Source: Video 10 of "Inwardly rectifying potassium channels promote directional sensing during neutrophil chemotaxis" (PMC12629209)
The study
The authors image neutrophils in living zebrafish larvae and use drugs, mutants, voltage sensors and light-gated channels to test what membrane potential does in neutrophil migration.

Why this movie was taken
To change the membrane potential of a whole neutrophil with light while it migrates spontaneously in the head mesenchyme. Three separate panels, left to right: mCherry alone (control), GtACR2-mCherry (labelled GtARC2; a light-gated anion channel) and BLINK2-P2A-mCherry (a light-gated potassium channel); both channels are used to hyperpolarize cells. Greyscale is mCherry fluorescence, marking the expressing neutrophils; it does not report voltage. A box marks the frame and region given blue light (445 nm laser, 3 s exposure in the methods); white asterisks are added by the authors on certain frames. Spinning-disk confocal, about 10 s between frames; the clock runs from 00:00:00 to 00:14:03 in the middle panel, and the other two panels are black by the last frame. Scale bar 10 µm.

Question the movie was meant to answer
Does whole-cell light stimulation alter neutrophil shape or movement, and does this differ between the two channels and the control?

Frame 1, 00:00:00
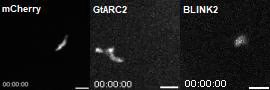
Each panel follows one neutrophil in the head mesenchyme of a living zebrafish larva, where these cells patrol without a wound to attract them. In migrating neutrophils generally, Rac and PI3K signalling drives actin-rich protrusions at the front, while RhoA and myosin II contract and retract the rear. Membrane potential could feed into this polarity through calcium entry, voltage-sensitive proteins or the charge of the inner membrane leaflet.

Blue light will test that link. BLINK2 should let potassium leave and pull the cell toward the potassium equilibrium potential. GtACR2 passes chloride, so its effect depends on the cell's chloride gradient. Cells with mCherry alone control for the light itself.

No stimulation box is present yet, so these are baseline shapes. The control neutrophil is slender and gently curved, as expected of a polarized cell, though one frame cannot show its direction. The GtACR2 neutrophil is stretched and angular, with thick lobes joined by a thin neck, probably because it is extending more than one protrusion or squeezing between tissue cells. The BLINK2 neutrophil is compact, with no clear front or rear; it may be weakly polarized, pausing, or seen end-on. The three cells start from different shapes, so each is best compared with its own pre-light behaviour.

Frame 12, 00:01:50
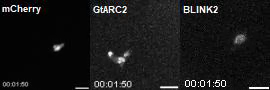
The neutrophils are still showing baseline behaviour, since no stimulation box appears, and the GtACR2 cell is clearly migrating. Its left lobe now reads as a rear rather than a second leading protrusion. It rounds into a knob and is drawn about 7 µm toward the cell body, mostly in the first minute, while the angular middle merges into the body. Myosin II contraction probably pulls this uropod-like tail along.

As the rear slows, the body sends out a new arm, faint by 01:30 and thicker by 01:50, with a smaller spur on another side. Actin-driven protrusions may be competing to set a new direction, or the cell may be steering around tissue.

The control neutrophil shortens: its upper end retracts while the opposite end advances slightly, suggesting the latter is its front. The BLINK2 neutrophil barely moves and rounds slightly. Shortening and branching therefore occur without light and cannot alone be taken as a response to it.

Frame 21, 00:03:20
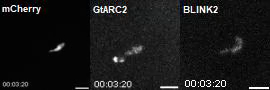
The GtACR2 neutrophil settles its direction, still with no stimulation box. The side spur is gone by about 02:20, while the new arm lengthens by roughly 8 µm over the interval and thickens as the middle of the cell thins. One protrusion has probably outcompeted the other, perhaps by drawing on shared actin regulators and membrane, and the body is moving in behind it. The rear knob follows more slowly, so the cell stretches. GtACR2 is fused to mCherry, so the bright knob may be folded or internal membrane rather than most of the cell's volume.

The BLINK2 neutrophil leaves its rounded state. A faint process appears by 02:20 and lengthens while the body stays round, then the body itself elongates and bends toward it between 03:00 and 03:20. This supports an earlier pause followed by polarization.

The control neutrophil extends a thin tip of about 3 µm, mainly after 02:40, but its main mass shifts slightly the other way, so its front remains uncertain.

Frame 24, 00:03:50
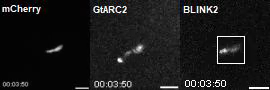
The BLINK2 neutrophil is already moving when the first stimulation box appears at 03:50, enclosing the whole cell. Its upper arm thins and shortens by about 4 µm, half of it by 03:40, while the opposite tip advances less than 1 µm, so the arm is probably a retracting rear. By 03:50 the cell has straightened and its mCherry, most intense near the middle at 03:40, is concentrated behind the leading tip. Since P2A separates mCherry from the channel, this probably reflects cell contents flowing forward. Rear retraction predates the light, and the frame cannot show whether the forward shift came before or after the 3 s exposure, so it is not yet a response.

The unstimulated GtACR2 neutrophil pulls its rear knob forward by roughly 2.5 µm while its front edge pauses. The centre of its mCherry still moves about 3 µm forward, so the cell is translocating as its rear catches up.

The control's thin tip advances about 3 µm and the other end follows, supporting the thin tip as its front.

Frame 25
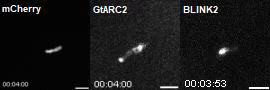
The BLINK2 neutrophil gathers abruptly into a compact body at its leading end, the first candidate response to light. At 03:50 mCherry spanned more than 10 µm; at 03:53 most of it fills a rounded body roughly 5 to 6 µm long, trailed by a faint process. The leading tip advances less than 1 µm, so the cell shortens from the rear instead of lengthening forward. The 3 s gap matches the exposure, so 03:53 is probably the first image after light.

Whether potassium efflux could act this fast is uncertain: engineered light-gated potassium channels including BLINK2 have relatively slow kinetics [PMC11043423], and voltage is not shown. Actomyosin contraction may have pushed cytoplasm out of the rear, though several micrometres in 3 s is fast for ordinary retraction. A focus shift could also dim the tail, and rear retraction had already begun.

The unstimulated GtACR2 neutrophil draws its knob slightly forward and extends a faint front tip by about 1 µm, while the control advances by about 1 µm, so both keep their ongoing polarity.

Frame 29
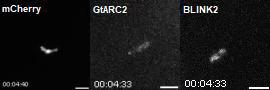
The light-exposed GtACR2 neutrophil keeps its elongated, polarized form but barely advances afterward. The box encloses it at 04:10. By 04:13 the rear knob lies about 5 µm and the front 2 to 3 µm farther along, then both nearly hold position until 04:33. That jump is too fast for ordinary crawling, so recoil of a stretched rear or tissue or focus movement may contribute. Its mCherry falls to about a fifth by 04:13 and nearly doubles again by 04:33, so part of the loss is probably reversible photoswitching or defocus, with bleaching added; it makes the knob's shrinkage unreliable. In the 40 s to 04:00 the centre of the cell had moved about 4 µm and the front had begun to advance again, so stopping is a real change in behaviour, though an effect of anion flow is unproven.

The BLINK2 neutrophil's compaction proves brief. A faint lobe appears ahead of the body by 04:03, then lengthens and fills, restoring a length of about 10 µm by 04:33. The front can therefore protrude soon after stimulation, probably by actin growth with cytoplasm flowing in behind. Its mCherry is not lost after light.

The unstimulated control advances about 4 µm and bends as its front turns, showing that steering needs no light.

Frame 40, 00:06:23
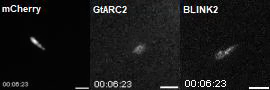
The GtACR2 neutrophil loses its elongated, polarized form and stays where it stopped. Its rear knob merges into the body by about 05:13 and the front draws back roughly 3 µm, so by 05:33, about 80 s after light, it is a compact cell some 6 to 7 µm long that stays put. Protrusion has probably failed while contraction continued, as expected if anion flow weakens front signalling. The dim signal could hide thin protrusions, and a spontaneous pause remains possible.

The BLINK2 neutrophil apparently reverses. Its former leading end pulls back about 3 µm, and after 05:43 a thin process grows some 5 µm from the earlier rear side, while the share of mCherry on that side rises from about a fifth to a half. Coming nearly 2 min after light, this may be ordinary repolarization.

The control neutrophil is boxed at 04:50. At 04:53 its front is forked, and for about 20 s the cell hardly advances; one branch then wins, and the cell straightens and crawls on. It moves about 10 µm over the whole interval, its cytoplasm filling the front by 06:23. Light alone therefore does not stop a neutrophil for long, though a brief hesitation could belong to the light or to ordinary steering. It also keeps its mCherry, so the dimming was peculiar to the GtACR2 cell.

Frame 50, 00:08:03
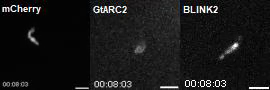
The BLINK2 neutrophil completes the reversal suggested earlier, supporting real repolarization. Its old front narrows into a lobe, apparently joined to the body by a faint neck at 06:43 to 06:53, while the share of its mCherry in the new half rises from about half at 06:23 to four fifths by 07:13. Rear contraction probably drives cytoplasm through this neck. The whole cell then brightens by about 80% between 07:13 and 07:23, more likely a return to focus than new contents. The new end advances and the rear follows by about 2 µm each; by 08:03 a faint process some 4 µm long angles off the front. In other work BLINK2 stays active in the dark for many minutes; if so here, potassium conductance does not block migration outright.

The GtACR2 neutrophil remains compact and stationary nearly 4 min after light, with at most a faint lobe since 07:33. GtACR2 normally closes within a second, so a light-induced arrest would need lasting downstream effects; a spontaneous pause or light damage remains possible.

The control neutrophil slows, then turns sharply: a thin arm appears by 07:13, lengthens, and curves as the rear follows about 5 µm.

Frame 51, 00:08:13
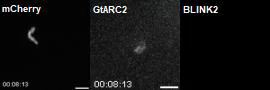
The control neutrophil keeps crawling around its bend. Its upper arm advances about 1 µm and looks fuller, while the opposite end is drawn in by a similar amount. Matched front and rear movement suggests that protrusion and contraction remain coupled through the turn, with cytoplasm flowing into the new arm.

The GtACR2 neutrophil stays in place about 4 min after its light exposure. The faint lobe on its upper side is slightly more distinct, but the body does not follow, and at this low mCherry level the change is close to noise. It may be a weak attempt at protrusion, not yet recovered migration.

The BLINK2 panel is blank because its recording has ended, not because the cell died or lost expression. That neutrophil was last seen elongated, with a process at its new front, a little over 4 min after light, so its record shows brief compaction and later reversal without lasting arrest.

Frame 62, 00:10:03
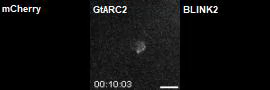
The control neutrophil completes its turn by moving along its own bend. Its front arm advances about 5 µm by 09:43, fastest between 08:53 and 09:13, while the rear is drawn in steadily by about 7 µm, so the cell shortens slightly and straightens. The tail thins and dims as mCherry gathers in the leading half, as expected if rear contraction drives cytoplasm forward into an actin-supported front. Its blank panel at 10:03 means the recording ended. Boxed at 04:50, it kept crawling and turning for almost 5 min after its exposure.

The GtACR2 neutrophil still does not translocate, nearly 6 min after light. It changes from a slanted oval to a rounder body by about 09:13, and the faint upper lobe becomes less distinct, so that lobe led to no renewed migration. The cell probably lacks a dominant front, though rounding alone cannot separate lasting arrest from light damage or a long pause.

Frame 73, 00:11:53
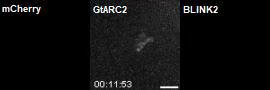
The GtACR2 neutrophil regains an elongated, polarized form, the first clear sign of recovery since it became compact. A small spur on its upper side at 10:23 becomes a faint arm by 10:53, about 6.7 min after light. The arm keeps extending at a fairly steady pace, by about 5 µm in all, while the body narrows behind it. A second, fainter lobe grows out at an angle from about 11:33, so the front is forked by 11:53, when the cell spans roughly 12 µm with a bright knob at the opposite end.

Actin-driven protrusion has probably resumed, at two competing sites, and is drawing membrane and cytoplasm from the body. The knob, probably a re-formed rear, moves forward only about 1 µm, so the cell is mostly stretching and has not yet resumed full crawling.

This recovery makes lethal light damage unlikely. A reversible arrest fits, perhaps lasting until ion gradients or front signalling were restored, but a long spontaneous pause would look similar in one cell.

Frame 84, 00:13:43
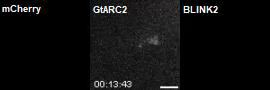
The GtACR2 neutrophil turns its renewed protrusion into movement, about 9.5 min after light, so recovery now includes crawling as well as shape. By 12:33 mCherry collects at the end of the new arm. From 13:03 this leading body enlarges, and by 13:43 it fans into a broad front some 5 µm across, its edge about 2 to 3 µm farther forward. The middle of the cell dims, and the competing second lobe fades away after 13:03, so one front has probably won.

The rear knob follows by about 2 µm, mostly before 12:53, presumably drawn in by actomyosin contraction. Its link to the body is now almost invisible, but its forward movement suggests a thin tail still connects them. Because GtACR2-mCherry marks membranes, the shift shows membrane moving forward, probably with the cytoplasm.

Regained front–rear coordination fits a reversible arrest that far outlasts the 3 s exposure, though a single cell cannot exclude a spontaneous pause.

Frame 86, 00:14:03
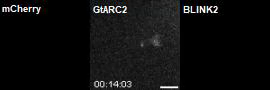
The GtACR2 neutrophil keeps crawling to the end of its record, nearly 10 min after light, and its rear now follows its front. The leading body and the rear knob each move forward by about 1 µm, mostly in the last 10 s, so the cell translocates instead of stretching further. Actin-driven protrusion probably carries the broad front while myosin II contraction draws in the tail. A faint haze of GtACR2-mCherry extends from the body toward the knob, modestly supporting a thin tail between them, though it is close to noise.

Across the three cells, the BLINK2 neutrophil compacted briefly and later reversed, the control kept migrating, and only the GtACR2 neutrophil showed a long arrest, followed by recovery. A channel-specific, reversible effect is therefore plausible. Voltage was not measured, however, and with one cell each, spontaneous pausing or differences in expression and light sensitivity remain possible.

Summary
Migrating neutrophils couple an actin-driven front to a rear retracted by myosin II; this machinery is known from other work and not labelled here. Before light, all three cells changed shape: the GtACR2 cell chose one of two protrusions (01:50 to 03:20), and the BLINK2 cell left a rounded state to become elongated.

The BLINK2 neutrophil, boxed at 03:50, compacted by 03:53, regained about 10 µm length by 04:33, then reversed, with most of its mCherry in the new end by 07:13. The GtACR2 neutrophil was moving forward until it was boxed at 04:10. After a jump seen at 04:13, its centre stayed within about 2 µm until 10:23; it kept an elongated shape until about 04:33, then drew in its rear and front and was compact by 05:33. An arm grew from about 10:23, the front forked, one branch won, and by 14:03 the rear was following. The control, boxed at 04:50, forked at 04:53, paused for about 20 s, then kept crawling and turning until its record ended shortly before 10:03.

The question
Partly. Both channel-expressing neutrophils changed after whole-cell light, in different ways. The BLINK2 cell shortened for seconds (03:50 to 03:53), soon protruded again and later reversed, without lasting arrest. The GtACR2 cell stopped translocating from 04:13, lost its elongated shape by 05:33, and recovered only after 10:23 (elongated by 11:53, crawling by 13:43). The control received the same kind of light and hesitated only briefly.

A channel-specific effect, strongest with GtACR2, is plausible. Proof is lacking: there is one cell per condition and voltage is not shown. The BLINK2 cell was already retracting its rear before light, and a spontaneous pause could contribute. Only the GtACR2 cell lost much of its mCherry after light, so a focus change, a larger light dose or light damage in that cell cannot be excluded.

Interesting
1. The GtACR2 neutrophil's arrest far outlasts a channel that normally closes within a second. Chloride redistribution, cell-volume change or lost front signalling could persist. Confidence in the arrest is high, in its cause low. Repeat across many cells with voltage, chloride and PI3K or Rac sensors, plus a non-conducting mutant.

2. The recovering GtACR2 neutrophil heads in roughly its earlier direction, and a bright spot marks its rear side at 10:03. Rear components or a tissue path may preserve polarity through arrest. Confidence is low, given one dim cell. Track myosin II or microtubules with tissue structure, and compare headings before and after arrest.

3. The BLINK2 neutrophil compacts within about 3 s, and the GtACR2 rear knob jumps about 5 µm between 04:10 and 04:13. Sudden contraction or release of a stretched rear could explain both. Engineered potassium channels such as BLINK2 have relatively slow kinetics [PMC11043423], so 3 s may be too short for a channel effect. Confidence is low because focus or tissue may have moved. Use fast volumetric imaging with a tissue marker, with and without myosin inhibition.

